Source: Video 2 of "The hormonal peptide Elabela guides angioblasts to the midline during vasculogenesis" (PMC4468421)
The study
Angioblasts, the precursors of endothelial cells, are specified in the lateral plate mesoderm on both sides of the embryo and later form the first axial vessels underneath the notochord at the midline. The authors use morpholinos, mutants, overexpression and cell transplantation in zebrafish embryos to test which signals control angioblast movement.

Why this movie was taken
It shows live angioblasts in an embryo injected with morpholinos against both Apelin receptor genes, aplnra and aplnrb. A separate movie shows wild-type embryos over the same period. Angioblasts are visualized by the transgene Tg(fli1a:EGFP)y1 (green); no other marker is mentioned for this movie. It is a single-panel fluorescence time-lapse covering 12.5 to 16 hours post fertilization in 14 frames (about 16 min apart if evenly spaced; the interval is not stated). The view is probably dorsal, as in the related figures, but this is not stated for the movie. No clock or scale bar is visible in the frames checked.

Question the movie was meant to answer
How do angioblasts behave over this period when both Apelin receptors are knocked down, in terms of position, movement and cell shape?

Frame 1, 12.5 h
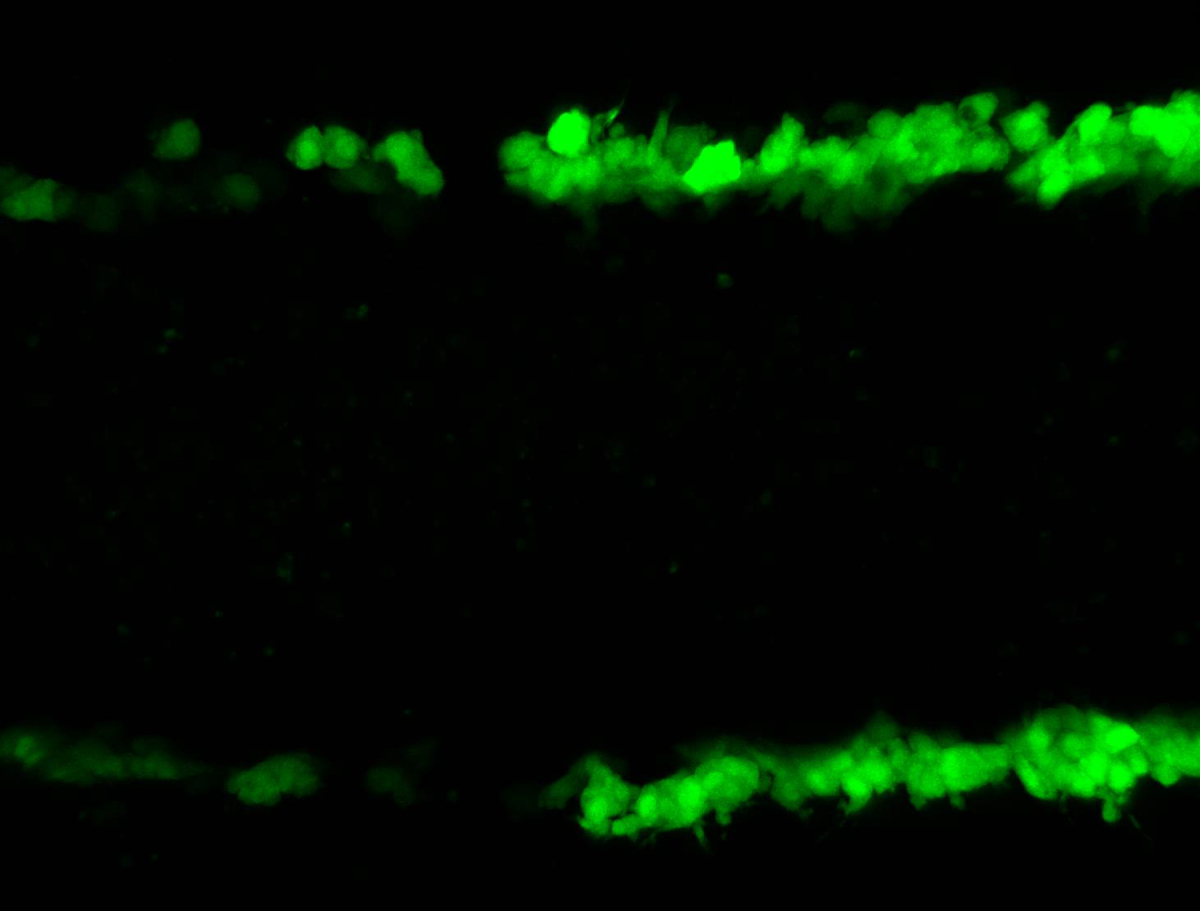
Angioblasts lie in two stripes, one in the lateral plate mesoderm on each side of the embryo, and the wide space between them holds the unlabelled midline tissues, presumably the notochord flanked by somites. In wild-type zebrafish, angioblasts leave these stripes during somite stages, migrate medially and gather beneath the notochord, where they build the dorsal aorta and cardinal vein. The Apelin receptors are G-protein-coupled receptors known to bind two secreted peptides, Apelin and Elabela/Toddler. Knocking down both receptors tests whether angioblasts need this signalling to leave the stripes and head for the midline.

At 12.5 h the angioblasts are specified enough to express fli1a:EGFP, but none has reached the midline; the few faint specks there are too small to be cells. Most cells are rounded and packed into clusters. Some extend fine protrusions, so they are not inert, but the clearest ones point laterally, away from the midline. In the wild-type movie most cells are also still in stripes at this time, but a few dim ones in the sparser part already stretch medially, so a small lag may already exist. Toward one end, probably the head end, where migration normally starts, the stripes here thin into dim, scattered, round cells. Because Aplnr signalling also guides mesoderm movement during gastrulation (PMC9473572), the starting stripe position could itself be altered; without a scale bar here, the spacing cannot be compared with the control.

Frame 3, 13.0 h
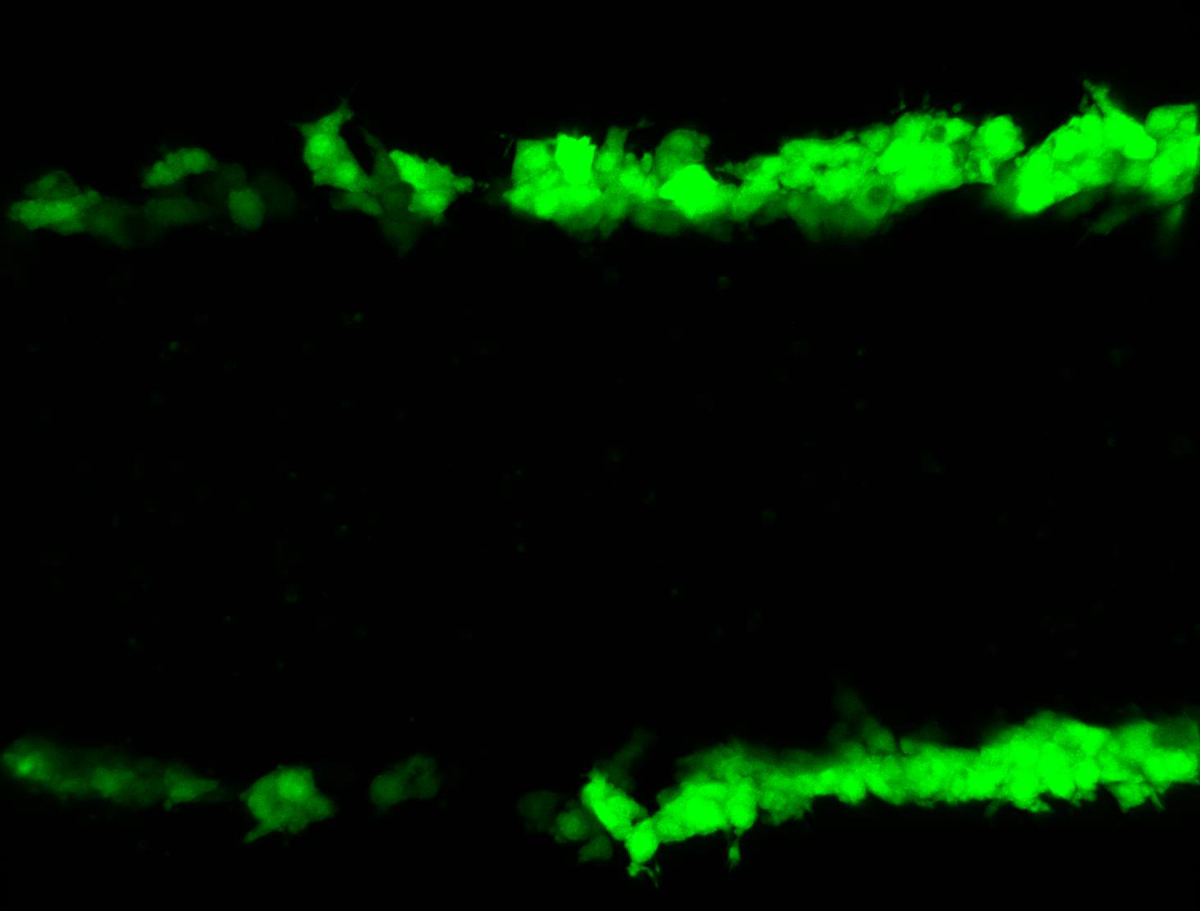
The angioblasts are actively reshaping within their stripes but have not set off for the midline. Over about half an hour, formerly round, scattered cells on one side become angular and extend processes, some lateral and some along the stripe toward neighbouring angioblasts. One strongly labelled cell in the same stripe draws out a lateral point and then becomes compact again while barely changing position. So with both receptors targeted, these cells can still remodel their surface, probably through actin, and what is missing so far is net medial displacement.

A few dim cells or processes now project slightly from the medial edges of both stripes, so protrusion is not exclusively lateral. They stay attached to the stripes, and whether they are early migration attempts is unclear. GFP is brighter in many cells while the midline specks are not, which fits continued reporter accumulation. In the wild-type movie at about this time, angioblasts in the sparser part have already stretched or moved most of the way to the midline, while the densest stretches are still in their stripes. The knockdown cells therefore already seem to lag, though a mismatch in stage or body level could explain part of that.

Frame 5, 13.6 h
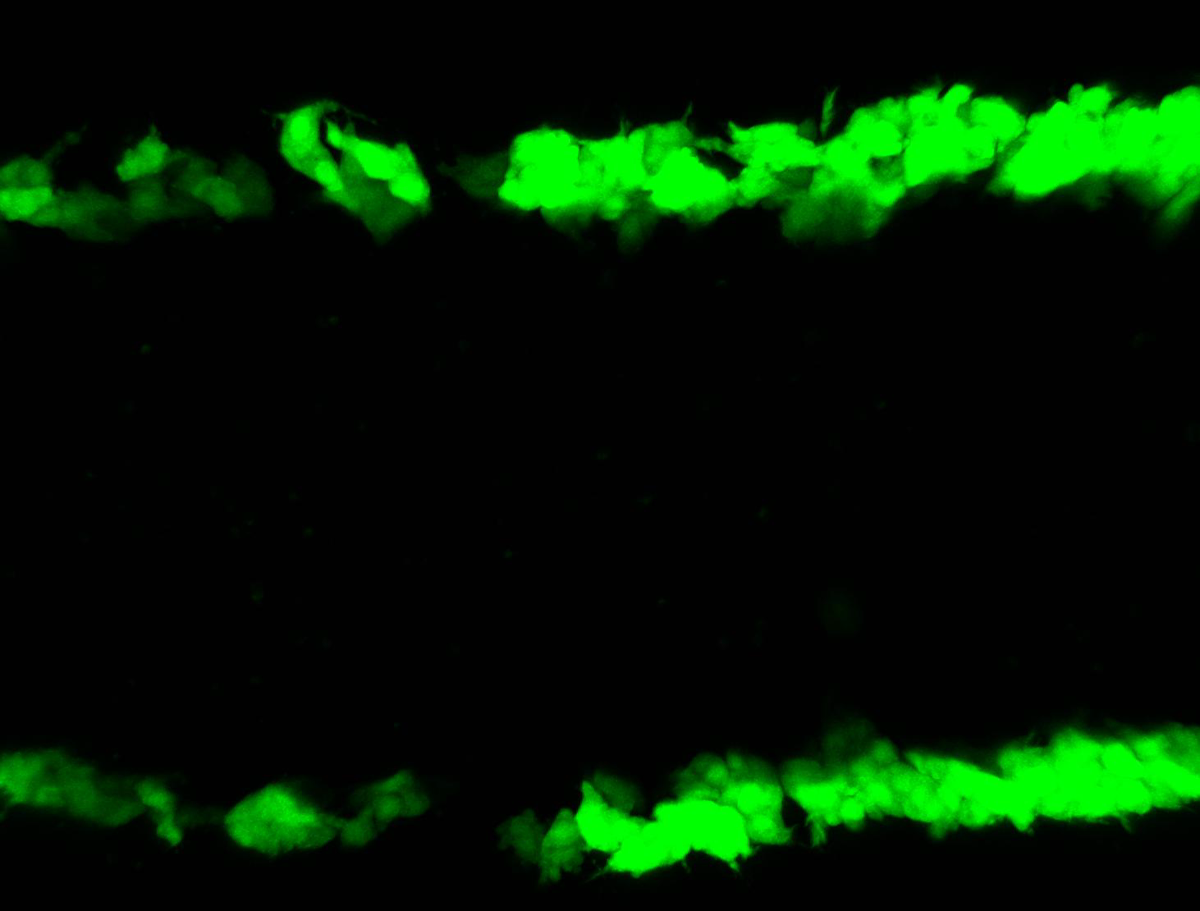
The angioblasts keep rearranging within their stripes, and the stripes as a whole do not move medially. In the sparse part of one stripe, a rounded cluster and its neighbours extend toward each other along the body axis and nearly close their gaps. In the opposite stripe, two splayed cells draw together into a compact group. Elsewhere a gap opens within a dense stretch, so contacts are both made and lost. With both receptors targeted, these cells probably still have working adhesion and actin-based motility, but little of it becomes collective medial movement.

One possible exception is a dim medial projection noted at 13.0 h: a faint streak stretches from it toward the midline, then a faint rounded body lies free in the space between the stripes. It may be an angioblast that left, by incomplete knockdown or a receptor-independent route, or another fli1a-expressing cell type; it is too dim and blurred to identify. Dim cells along the opposite medial edge bulge but remain attached.

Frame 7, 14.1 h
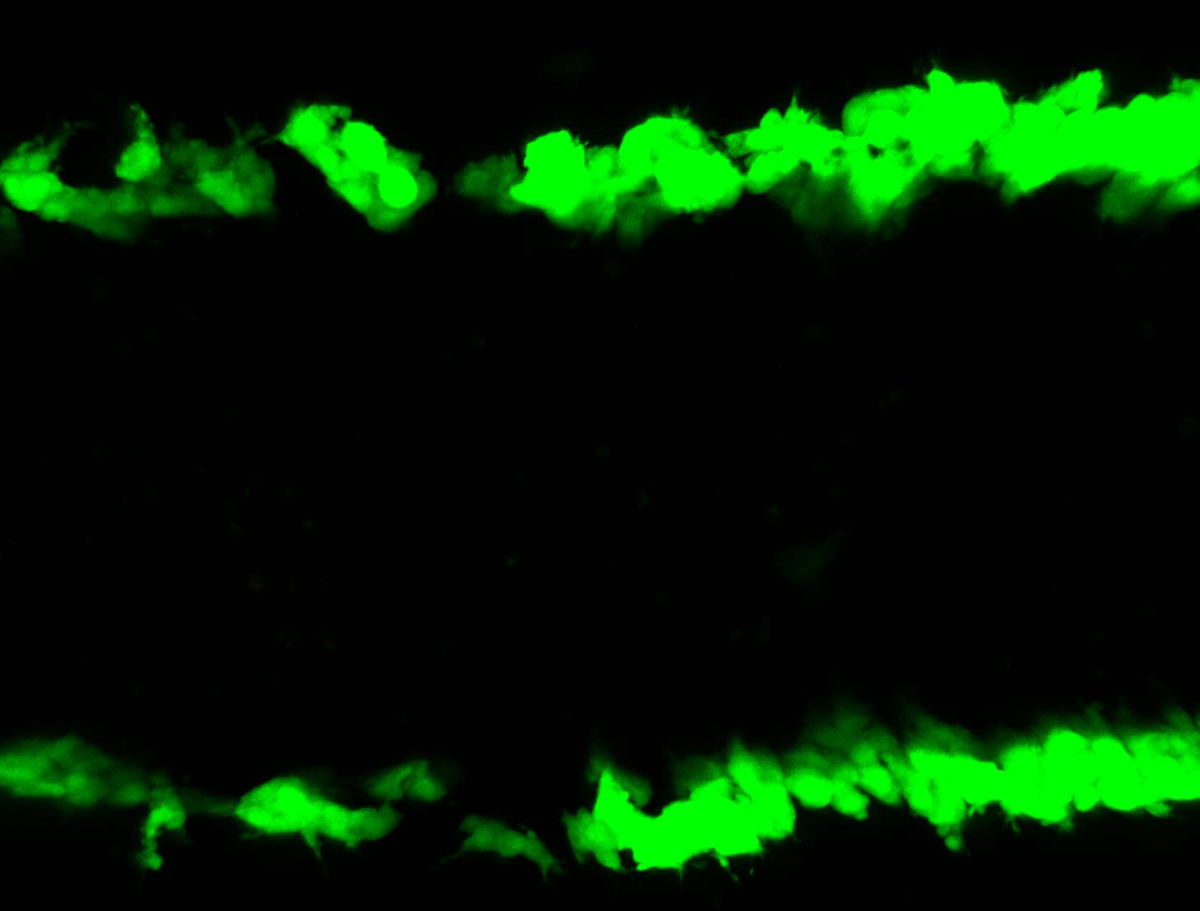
The angioblasts stay motile, but most of their movement still runs along or within the stripes, not toward the midline. At the end of one dense stretch, a few dimmer cells stretch along the body axis, separate from their neighbours and become a spindly group with pointed ends in the gap. Nearby, a rounded cluster elongates and puts out lateral spikes, while another cell draws out a long lateral process. In the opposite stripe, the splayed pair closes its remaining gap and forms a compact bar. Protrusion and changing cell contacts therefore persist with the receptors targeted, so a directional cue, or the response to it, is probably what is weakened.

The faint free body moves steadily medially and becomes more angular, now lying well over halfway from its stripe to the midline. That favours a living, migrating cell, though its identity remains uncertain. Dim medial bulges on both stripes remain attached, so this looks like a rare exception.

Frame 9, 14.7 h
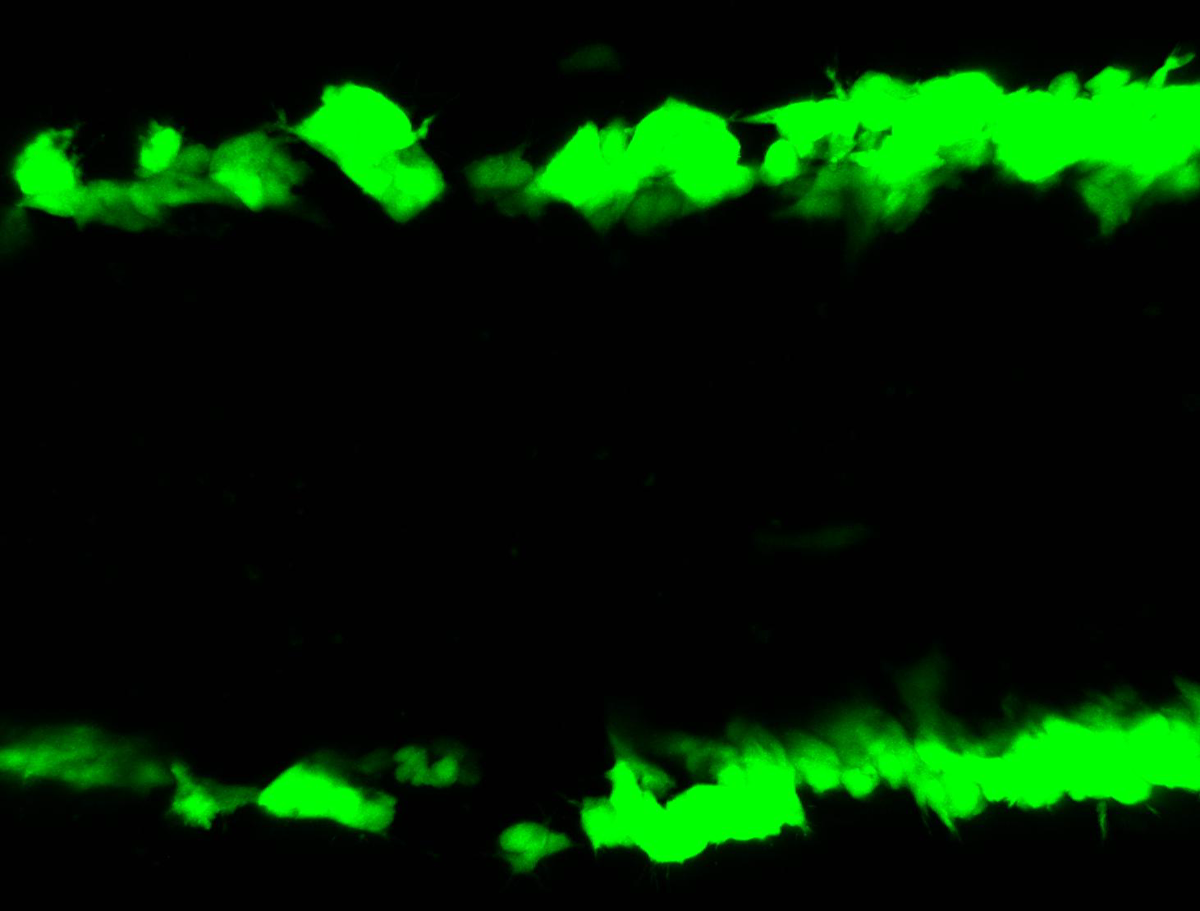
The angioblasts remain in their two stripes, but some dimmer cells along the medial edges now reach further toward the midline. A blurred projection lengthens from a dense part of one stripe, and pointed ones appear along the other, all still attached. Medial polarity is therefore not abolished, perhaps through residual receptor or other cues, but extension is not yet becoming departure.

Elsewhere, protrusions are short-lived and yield little net travel. The spindly group in the gap stretches to touch the neighbouring dense cluster, then detaches and rounds up, while another cell withdraws its long lateral process. New fine lateral spikes form in both stripes. The larger clusters look smoother and more compact, though saturated GFP may hide their boundaries.

The faint free cell slows and elongates along the body axis, still short of the midline. This could be a change of direction, or a surface it meets there guiding its shape; its identity remains uncertain.

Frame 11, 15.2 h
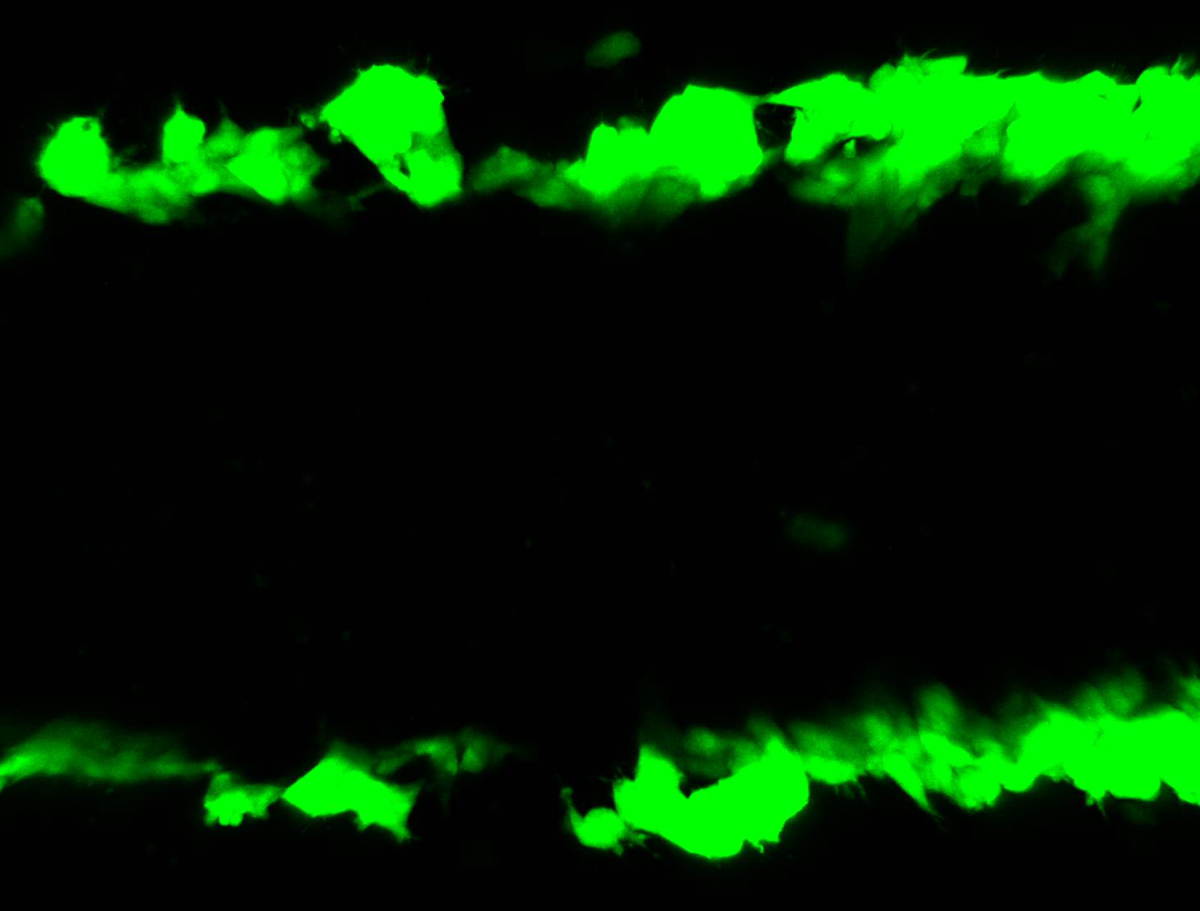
The angioblasts keep extending, retracting and exchanging contacts, but the two stripes still do not close on the midline. The small group in the gap shows how this activity is spent: it draws out a long process along the body axis, away from the nearby dense cluster, while its other end meets that cluster, then rounds up against it. It has rejoined neighbours rather than moved medially. Part of this lengthwise shift is shared by neighbouring cells in both stripes, so it is probably tissue movement or drift.

Medial extension is uneven. One projection lengthens and branches while staying attached, whereas the tallest on the opposite stripe shortens. Some cells can therefore still probe medially, and at least one protrusion lasts and grows, but no cell body has yet been seen to follow. In the wild-type movie most angioblasts have already gathered near the midline by about this time, so the difference is now large.

The faint free cell rounds, then elongates slightly again, with little net progress. Its earlier elongation was thus transient, weakening the idea of a guiding surface. Its advance has stalled for now.

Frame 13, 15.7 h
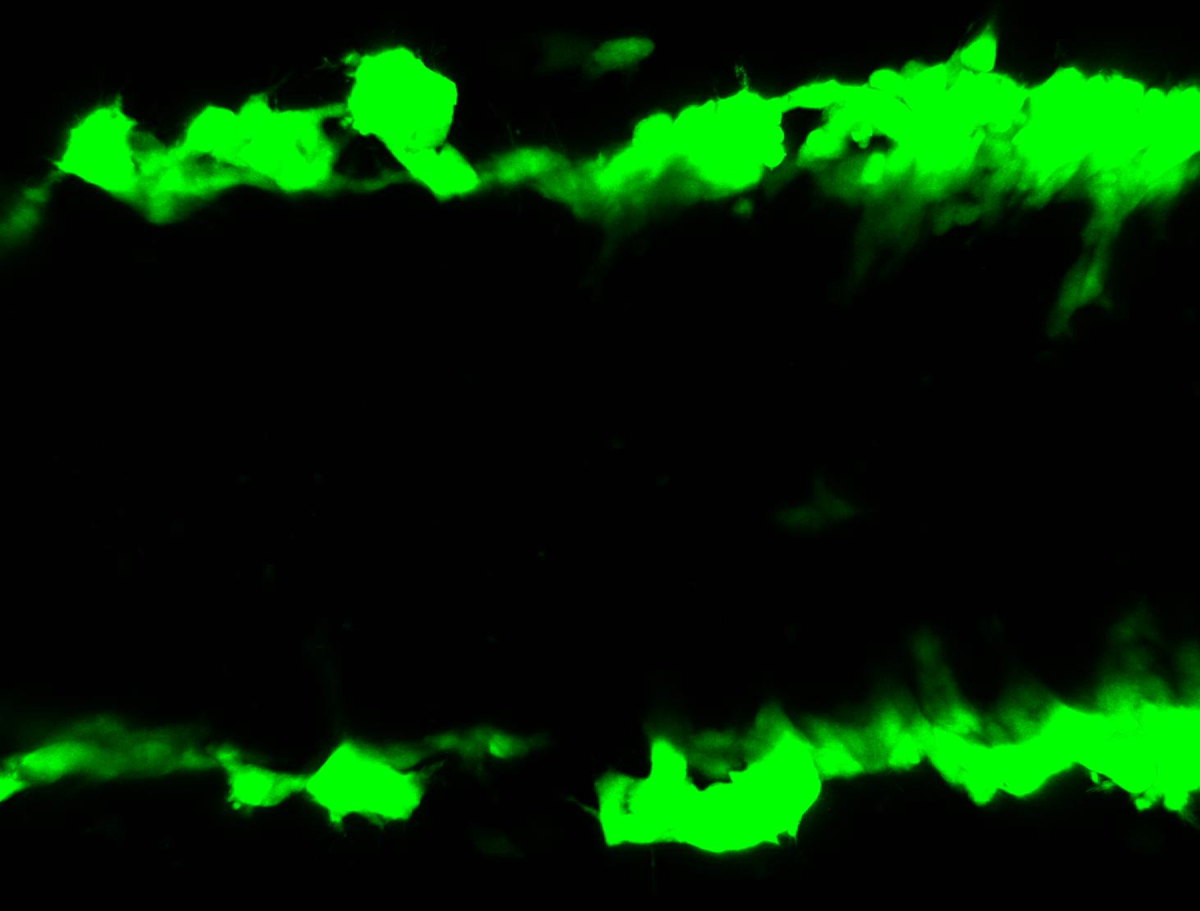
The angioblasts now extend further toward the midline, although the bulk of both stripes still stays lateral. The branched medial projection lengthens steadily and reaches roughly halfway to the midline. Its outer part is thicker and brighter than the stalk joining it to the stripe, so a cell body may be moving out behind the tip. Faint, thin processes also start medially from the sparser parts of both stripes, clear by 15.5 h and longer by 15.7 h, while dim projections in the dense part of the opposite stripe lengthen mainly late in the interval. Medial reaching is therefore becoming more widespread; residual receptor, delayed migration or another cue could explain this.

Most other remodelling stays within the stripes. Cells in one stripe bridge its last lengthwise gap and make it continuous, and thin processes link other neighbouring clusters. In the opposite stripe the rounded cell beside the gap merges into its cluster's outline, but that gap stays open. Another cell pushes out laterally.

The faint free cell stretches along the body axis, then becomes angular with a small medial point, gaining only slight ground. It remains active, but its identity is still unclear.

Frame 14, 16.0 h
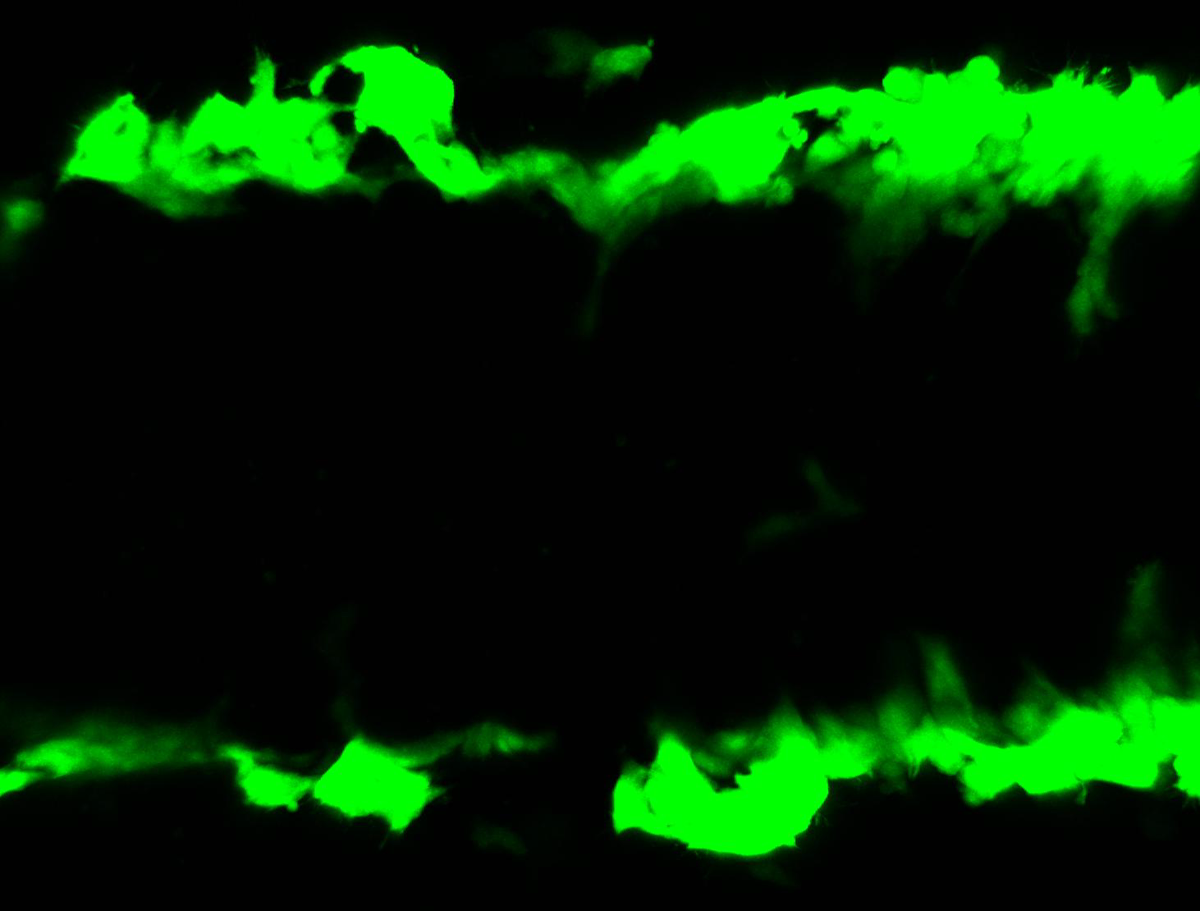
At 16.0 h, the end of the movie, the angioblasts are still motile and some reach medially, but both stripes remain lateral and have not gathered at the midline. The thin processes from the sparser parts of both stripes lengthen further, one of them to roughly halfway to the midline, and a dim projection in the dense part of one stripe lengthens too. The branched projection, however, has stopped advancing and stays tethered by its stalk, so no cell body has visibly left the stripe there.

The faint free cell spreads into two thin arms, one along the body axis and one reaching close to the presumed midline, while its body barely moves. Nearer the lateral side, a large cluster curls out a process that nearly encloses a gap.

In the wild-type movie nearly all angioblasts have gathered around the midline by this time; here only about 2% of the labelled area in the dense region lies in the central half of the space between the stripes. Protrusion and medial polarity therefore persist with both receptors targeted, whereas sustained movement of cell bodies is rare. Aplnr signalling probably helps turn probing into directed migration, but delayed development or an altered starting position after gastrulation could contribute, and one control movie cannot exclude them.

